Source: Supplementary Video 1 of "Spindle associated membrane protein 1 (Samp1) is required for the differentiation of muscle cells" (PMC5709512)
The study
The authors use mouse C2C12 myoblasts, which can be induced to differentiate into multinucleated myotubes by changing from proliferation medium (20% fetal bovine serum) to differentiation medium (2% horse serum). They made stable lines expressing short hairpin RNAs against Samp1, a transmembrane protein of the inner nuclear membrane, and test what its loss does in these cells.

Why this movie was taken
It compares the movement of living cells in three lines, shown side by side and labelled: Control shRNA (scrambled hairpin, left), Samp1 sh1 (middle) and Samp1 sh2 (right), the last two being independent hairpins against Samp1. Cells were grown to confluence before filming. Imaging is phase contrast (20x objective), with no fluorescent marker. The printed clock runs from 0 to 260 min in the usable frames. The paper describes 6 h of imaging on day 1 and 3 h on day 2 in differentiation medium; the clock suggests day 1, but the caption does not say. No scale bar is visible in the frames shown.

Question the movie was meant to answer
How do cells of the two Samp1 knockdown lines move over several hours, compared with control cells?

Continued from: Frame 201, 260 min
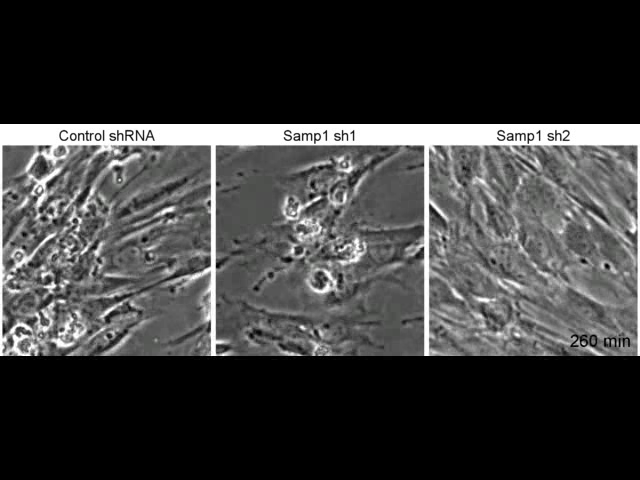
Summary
Confluent C2C12 myoblasts crawl by actin protrusion, adhesion and myosin contraction, with the nucleus carried along; Samp1 interacts with SUN1, SUN2, emerin and A-type lamins [PMC6210792] and may link nucleus to cytoskeleton. From 0 to about 70 min all three lines remained packed and aligned while margins extended and retracted. The control made the largest single displacements: one flat cell's nucleus moved about its own width by 40 min, and a compact cell travelled along the bundle, crossed its edge by 95 min and left the field by 105 min, undivided. In sh1, fast withdrawals at 95-115 min and a concave edge at 175 min showed that contraction continues despite the hairpin. Smooth, probably cell-free area there rose from about 4% of the field before 115 min to 18% by 190 min, then levelled off. The control opened smaller patches (185-190, 240-255 min), reaching about 3%. Sh1 cells gathered around rounded bodies, while rounded or granular bodies accumulated in the control bundle. A thin sh1 process reappeared at 230-240 min, so withdrawal was partly reversible. The sh2 layer reshaped modestly and stayed continuous to 260 min. I saw no clear division or fusion.

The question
Both Samp1 knockdown lines remain motile over 260 min, and the movie shows no motility change common to them. Local displacement per five minutes in sh1 equals or slightly exceeds the control (about 1.1 times), whereas in sh2 it is about 0.6-0.7 times, from start to end. The control's conspicuous travellers (10-100 min) therefore do not mean that knockdown cells as a whole move less. The paper's other three-line movie gives the same order, sh1 at or above control and sh2 below. There, however, it is the control that rounds up and opens gaps, after about 235 min, while both knockdown layers stay largely continuous. Gap opening in sh1 here is thus a property of this field rather than of Samp1 loss. These are single small fields with unequal packing and debris, and the measure mixes crawling with border reshaping, so the sh2 difference is suggestive only.

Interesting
1. Rounded bodies and gaps become prominent together in control and sh1 by 200-260 min, but not in sh2, and the other movie repeats the pairing in the control. Detachment or death may loosen the layer, or contraction may shed cells; in other work, some apoptosis is needed for C2C12 differentiation [PMC7206035]. The association is fairly sure, its cause unknown. Test with caspase and membrane-integrity dyes at matched densities, adding a myosin inhibitor.

2. A poorly spread control cell bends, turns and crosses the bundle (40-100 min), suggesting amoeboid crawling over neighbours. I am fairly sure it moves actively, less sure of the mode. Test with sparse membrane and actin labelling in three dimensions, and inhibitors of myosin or Arp2/3.

3. By 40 min the control nucleus has outpaced granules on or in its cell, then it stalls while granules move by 70 min. Nuclear transport may be intermittent and separable from crawling. This is tentative, from one cell. Test by tracking labelled nuclei and cell outlines, with Samp1 rescue and LINC disruption.

